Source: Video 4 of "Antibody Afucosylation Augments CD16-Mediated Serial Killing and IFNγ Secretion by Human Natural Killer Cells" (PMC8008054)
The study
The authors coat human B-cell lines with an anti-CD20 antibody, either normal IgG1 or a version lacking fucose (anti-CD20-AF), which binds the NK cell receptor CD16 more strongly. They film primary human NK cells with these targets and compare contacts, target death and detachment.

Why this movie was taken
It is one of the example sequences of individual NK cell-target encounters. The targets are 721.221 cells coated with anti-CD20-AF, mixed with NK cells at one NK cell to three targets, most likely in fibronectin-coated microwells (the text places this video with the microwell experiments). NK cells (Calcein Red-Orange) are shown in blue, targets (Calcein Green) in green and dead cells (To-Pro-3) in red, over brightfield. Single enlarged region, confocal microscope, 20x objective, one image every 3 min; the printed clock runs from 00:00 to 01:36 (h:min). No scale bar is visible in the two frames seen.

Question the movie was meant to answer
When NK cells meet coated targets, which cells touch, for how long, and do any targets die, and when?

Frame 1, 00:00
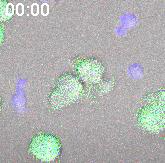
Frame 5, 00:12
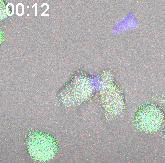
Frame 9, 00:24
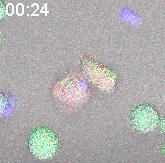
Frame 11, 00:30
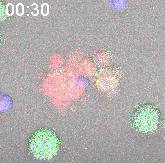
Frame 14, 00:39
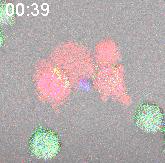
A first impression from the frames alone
One NK cell handles two B cells at once and both die with overlapping time courses. Seen: the NK cell reaches the neighbour by 00:03, is wedged between both B cells at 00:12, and settles on the main target by 00:18. At that time the neighbour holds only faint To-Pro-3 and much calcein. The NK cell therefore engages the second victim before the first has lost its membrane barrier, and both are fully stained by 00:39. No other NK cell touches the pair. Inference: this is overlapping or near-simultaneous killing rather than classic serial killing (kill, detach, find the next target). Strong CD16 engagement could allow two synapses at once or a quick synapse switch. Granule delivery is not visible, so hits before the movie cannot be excluded.

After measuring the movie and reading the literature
One killer cell, two overlapping B-cell deaths
In one filmed encounter, a single natural killer cell touches one antibody-coated B cell, wedges itself between it and its neighbour, and both B cells take up the death dye within about ten minutes of each other, which is what the authors show this movie for.

What cannot be tested comes first. The movie has no granule, synapse or calcium signal, one pair of victims, and 3-min sampling. It cannot show when each lethal hit landed, or whether strong CD16 engagement matters.

What is seen, in 1 of 1 pair, is real. Two coated B cells lie touching. One natural killer (NK) cell reaches the right-hand one at 00:03, sits equally close to both at 00:12, is on the left-hand one by 00:21, and later stays in the cleft between them. No other NK cell in the crop comes near. Both B cells gain death dye while two untouched B cells stay flat, and frame differences show no splice.

The deaths overlap in every readout, with half-rise times 0 to 8 min apart. Their order depends on the readout. At a low threshold, colour-difference measures put the first-touched cell ahead by 6-8 min, but these measures also respond to loss of the green dye. Raw red separates the two poorly (69% of shifted regions). Strong staining comes first in the cell touched second, by about 7 min. I therefore do not claim that stain onset follows contact order.

The first reader's interpretation is partly supported: the second victim is engaged before the first is fully stained. I favour two quick hits in sequence, at about 60%, because contact was sequential and, in Video 9, four targets around one NK cell stain in a staggered, overlapping series. Two synapses working at once remain possible. Both cells were already dim in calcein at 00:00, though without red dye, so earlier damage is not fully excluded.

Overlap recurs in 1 of 5 other movies opened (Video 9). Videos 1, 3 and 5 show separate kills. In Video 2, with normal antibody, an NK cell is wedged between two targets that stain much later, about 18 min apart. One example per antibody cannot settle a difference.

The paper reports the event. The legend reads 'Lysis of two anti-CD20-AF opsonised 221 target cells simultaneously', and the text says some NK cells killed two targets within a short time span. Figures 2, 3 and 5 do not plot the overlap. The nearest independent paper I opened, PMC1828617, used the same target line, saw multiple contacts, and 'never observed' simultaneous killing. The finding is accurate, but it is the movie's stated point; only contact order and dye time courses from a single pair are additional.

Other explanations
1) Two lytic synapses at once at 00:12-00:15. For: NK cell equidistant from both; half-rise tie in colour differences. Against: contact began at B nine minutes earlier. About 22%. 2) One victim hit by spilled granule contents or as a bystander. For: the cells touch. Against: each has direct NK contact before staining; not excluded. About 8%. 3) One or both damaged before the movie. For: both dimmer in calcein and irregular at 00:00. Against: no red above background until after NK contact. About 8%. 4) Display, bleed-through or drift artefact. Against: untouched targets flat, strong red pixels zero in both cells before 00:21 and 84-92% at 00:42-00:45. Below 2%. Dependence on strong CD16 engagement: untested; no matched set with normal IgG1.

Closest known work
PMC8008054 (opened): the source paper reports this very event as simultaneous lysis; left over is contact order and the dye time courses of one pair. PMC1828617 (opened): IL-2-activated human NK cells on 221 targets; one NK cell can touch two or more targets at once, but killing was 'strictly in a sequential manner' and simultaneous killing was 'never observed'. Same targets, opposite statement; whether this pair contradicts it depends on the time resolution and on what counts as simultaneous. PMC6122987 (opened): with TAPI-0 an NK cell contacts two targets at 15 min and kills them at 42 and 114 min without detaching; dual contact, deaths far apart. PMC4820656 and PMC3464457 (opened by keyword only): nothing matching found. Wiedemann 2006 PNAS (not opened; seen only in the PMC1828617 reference list): its title states that cytotoxic T cells kill multiple targets simultaneously.

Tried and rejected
My first draft said the dye onsets follow contact order with a 6-min lag. Seven colour readouts were then compared: four support B first at low threshold, raw red does not separate them clearly, and strong red pixels put A first, so the claim was withdrawn to 'suggestive'. My first draft also said the main target does not clearly finish first; at 75% of rise it does. Video 2's gap was corrected from about 24 to about 18 min with finer frames. Splice, saturation and global colour shift were rejected. No second NK cell approached within the crop, but cells outside it, out of focus or before 00:00 cannot be checked. Strict NK segmentation drops out at 00:36 and 01:06.

